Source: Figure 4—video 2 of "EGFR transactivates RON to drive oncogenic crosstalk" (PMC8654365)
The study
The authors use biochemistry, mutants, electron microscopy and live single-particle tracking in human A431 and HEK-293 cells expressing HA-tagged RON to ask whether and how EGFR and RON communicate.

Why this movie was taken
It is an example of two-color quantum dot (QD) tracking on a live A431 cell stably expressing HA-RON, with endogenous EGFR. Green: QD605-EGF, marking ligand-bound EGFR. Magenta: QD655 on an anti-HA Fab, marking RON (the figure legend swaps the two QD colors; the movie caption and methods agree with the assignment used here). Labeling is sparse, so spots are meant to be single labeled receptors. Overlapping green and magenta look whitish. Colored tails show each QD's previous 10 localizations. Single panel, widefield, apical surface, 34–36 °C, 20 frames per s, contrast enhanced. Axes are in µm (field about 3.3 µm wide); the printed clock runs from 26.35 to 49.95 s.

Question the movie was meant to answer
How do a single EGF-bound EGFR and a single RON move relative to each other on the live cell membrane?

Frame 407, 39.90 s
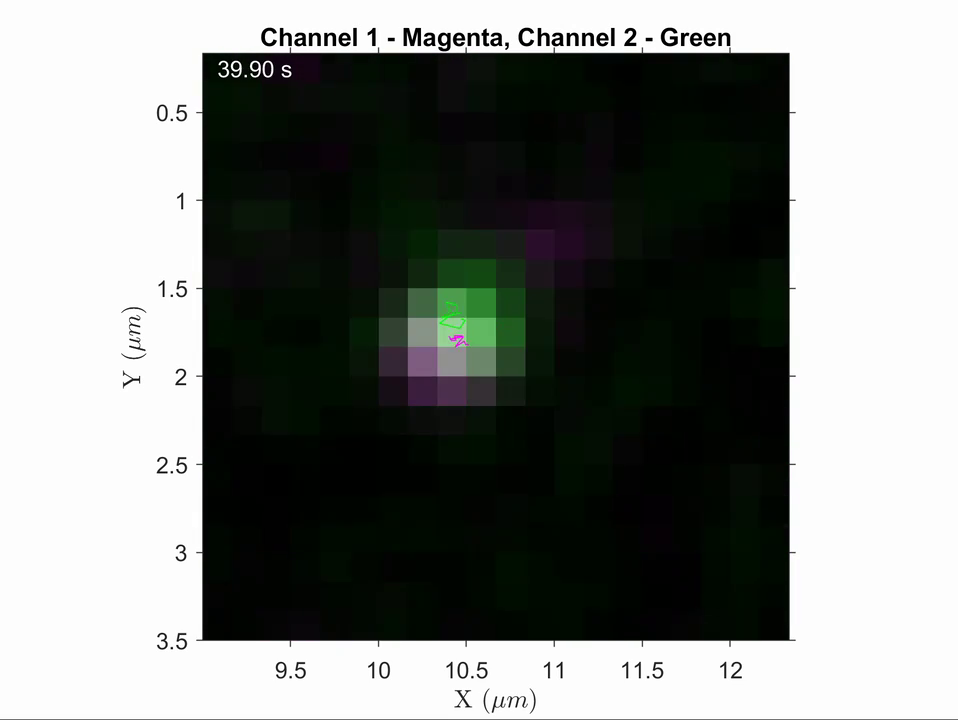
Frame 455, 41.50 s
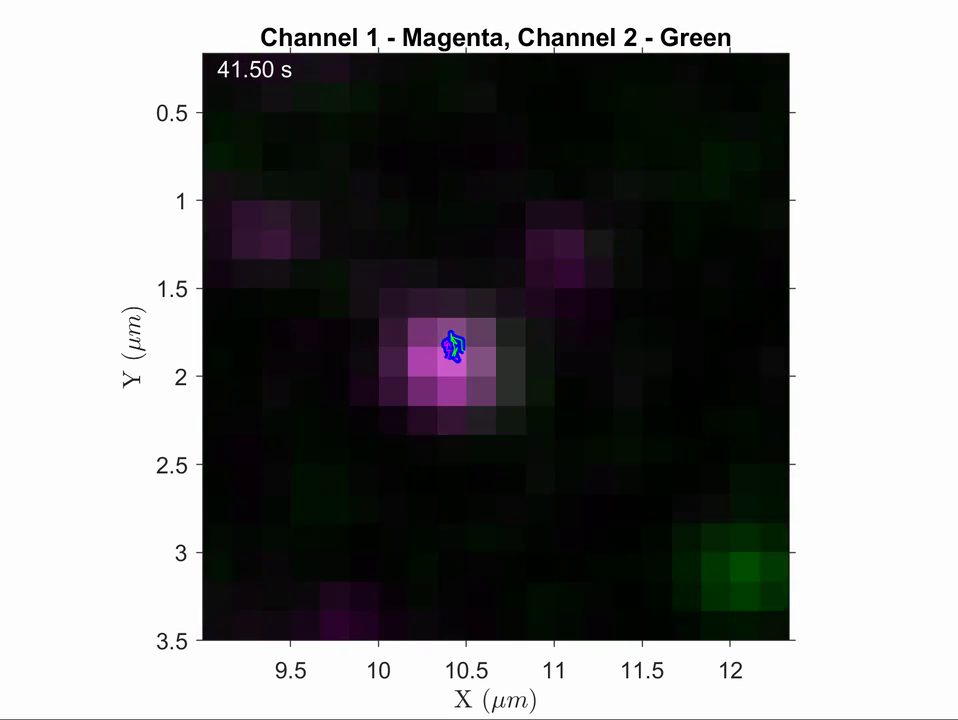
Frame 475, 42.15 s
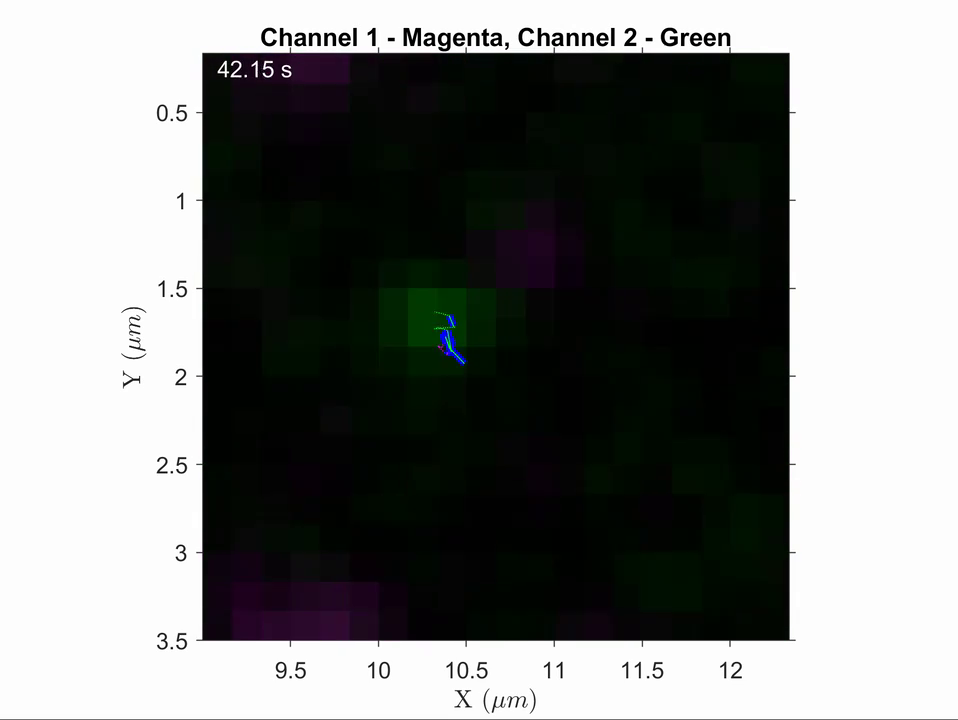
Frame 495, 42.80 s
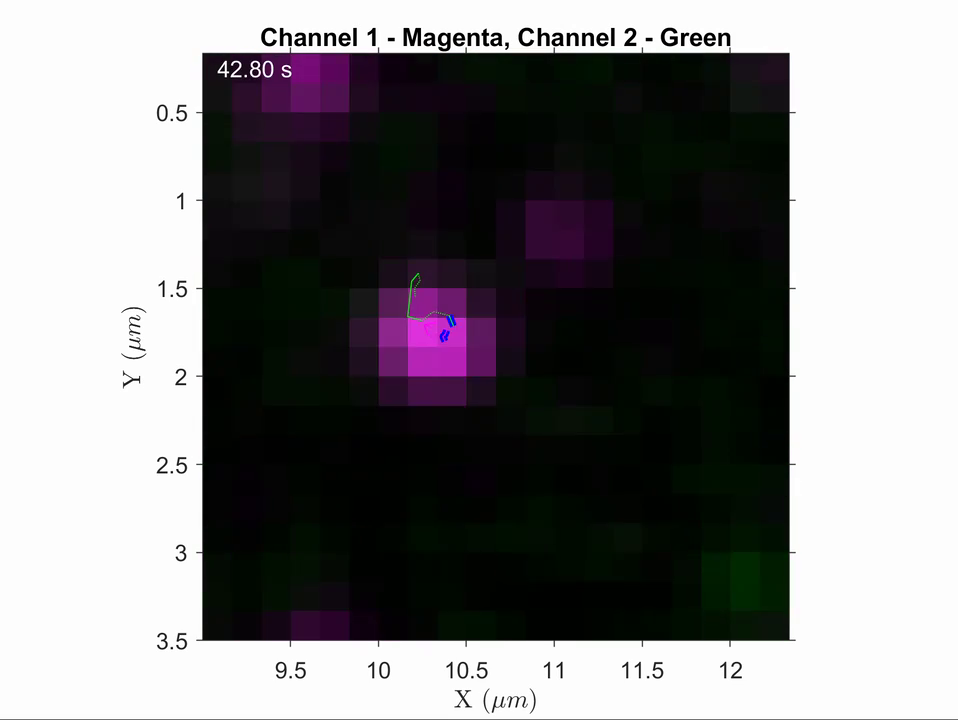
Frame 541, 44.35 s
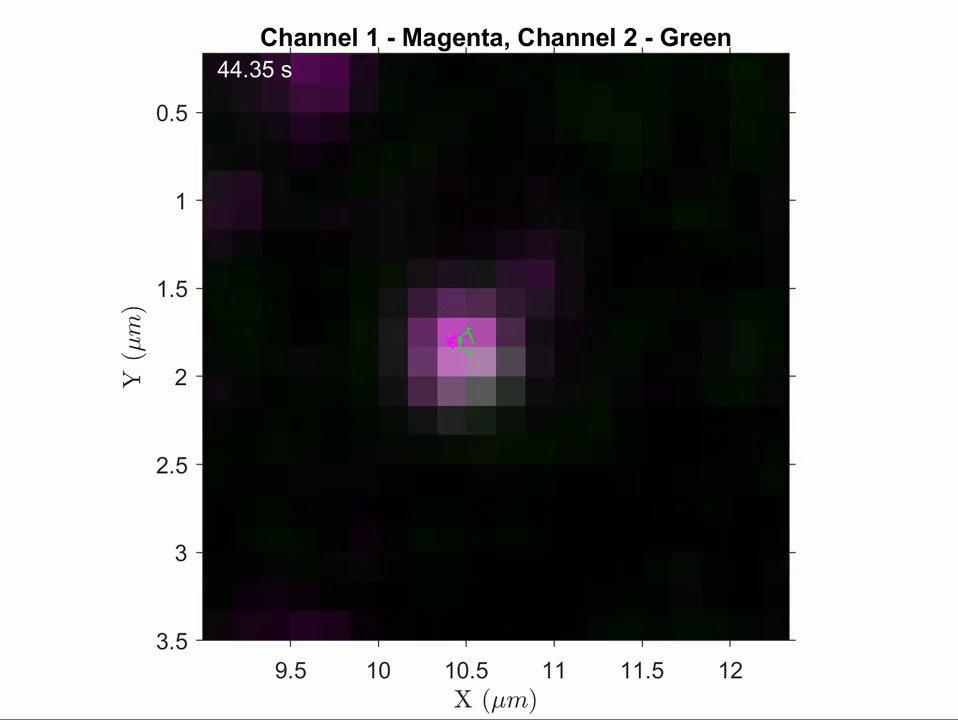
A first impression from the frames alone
EGFR and RON shift out and back together while too far apart for a direct complex. Seen in frames: as EGFR sidesteps and then makes a longer excursion, RON shifts about 0.1 µm the same way. When EGFR returns, RON shifts back about 0.1 µm. The RON at the patch edge makes no such jump, so stage movement is unlikely. Established: a direct receptor complex spans only tens of nanometers, whereas the gap reached 0.2-0.3 µm during this episode. Inference: the two may be coupled through something larger that moves, such as a drifting cortical corral, a scaffold or a cluster of unlabeled receptors. Co-motion is usually read as dimerization, so longer-range coupling would be a distinct mode. RON was dark for part of the episode, so the order of movements is uncertain, and this is one event.

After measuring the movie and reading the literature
Two paired receptors step aside and back once
One labelled RON receptor stepped about 0.1 µm aside and back, once, with a neighbouring receptor; whether they were coupled across a gap cannot be shown, because the main step came near contact range and the return was dark, and the paper's own figure labels the neighbour as a second RON, not EGFR.

The first reader saw RON step aside and back with EGFR while the two were too far apart to touch, and proposed coupling through something larger. What that needs most cannot be had here: the return happened in the dark, only one event exists, and no bleed-corrected raw data or actin test is available.

What is seen is one event in one pair. Magenta sat about 0.12 µm from its earlier place during 42.26-43.1 s and came back by about 0.14 µm, with standard errors under 10 nm. No other out-and-back excursion in the movie exceeds 0.1 µm. Green light does not leak into magenta, and an edge spot makes no fast step on the return, though it hardly covers the outward step.

The timing does not support co-motion across a wide gap. Magenta's main step fell between 42.22 and 42.28 s at fitted separations of 0.06-0.11 µm, within what outlined contacts in this movie show. Green's large jump came afterwards. At 0.33 s, steps correlate 0.62 below 0.08 µm and 0.14 at 0.2-0.4 µm, with an interval spanning zero. None of three testable other movies shows correlation beyond 0.2 µm, but two of those also show none at short range, so they are weak controls.

Several measurements point the other way. Magenta crept about 0.04 µm further as the gap opened, made two small moves in green's direction within it, and two dim fits lie nearer green. Magenta light may leak into green, making separations too small. Slow sideways movement is correlated, partly through drift shared with the edge spot, with a partial r of 0.65 left. A shared moving domain is therefore not excluded; I give it about one in five.

The figures change the subject. This file matches Figure 4-figure supplement 1, labelled QD655-RON and QD605-RON, while all four stills of Figure 4E match the file called video 4. So, by the figure's label, the pair is RON with RON and says nothing about EGFR.

The source already plots this trajectory, and its ensemble curves merge by about 0.4 µm. Parting and rejoining in a shared compartment is described for IL-4 receptor subunits. The likeliest reading, inferred and not shown, is a pair that steps near contact, parts briefly and meets again. The caption mismatch is the useful by-product.

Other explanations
(a) A shared moving corral, scaffold or cluster carrying both at 0.2-0.3 µm: about 20%. For: residual slow x co-movement, creep and small same-way moves in the gap, two dim refits displaced towards green, untimed return, separation at the outward step possibly underestimated by bleed. Against: magenta's moves in the gap are near its jitter; no step correlation detected beyond 0.2 µm at lags of 0.2 s or more; in the other wide-gap episode that I measured (about 38 s) magenta moved only (-0.04,-0.05) while green moved (-0.07,-0.21), the same direction but small.
(b) Coincidence of two confined walkers plus slow shared drift: about 15%. For: one event; edge spot drifts +0.04 µm in the return direction and correlates with magenta (r 0.85; 0.62 after the event). Against: largest magenta excursion coincides with green's excursion.
(c) Artefact of bleed, stage or dark frames: about 5%. Against: negligible green-to-magenta bleed, shift present in bright frames, no fast edge-spot return. Magenta-to-green bleed affects green and the separations, not the magenta shift.

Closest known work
Nearest paper opened: PMC5519985 (passages). IL-4 receptor subunits dissociate and re-associate within actin-bounded microcompartments, seen in some trajectories; latrunculin shortens co-trajectories. Same: parting and meeting again of one pair. Differs: ligand-induced cytokine receptor. Left as new: only one RON/RON example with a joint step, already plotted by the source.
PMC8654365 (source, opened): same trajectory, event not discussed; population correlation against separation.
PMC3661486 (abstract only): multi-colour quantum-dot tracking method. PMC4981600 (abstract only): simulated domain trapping and dimerisation.
Low-Nam et al. 2011 (cited by the source) is recalled as a nearer precedent; the title search did not find it and a guessed id was unavailable, so it is an unopened lead.

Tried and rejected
Green-to-magenta bleed as the cause (rejected); magenta-to-green bleed not corrected. Fast stage jump on the return (rejected); slow shared drift was found. First dark-frame fits jumped to a neighbouring faint magenta spot and were replaced. Edge-spot centroids were replaced by one-dimensional fits. Step correlations near zero or negative at short range in videos 4 and 5, and -0.22 at 0.1-0.2 µm in video 1 against 0.79 in video 6, show that the tests differ between movies.

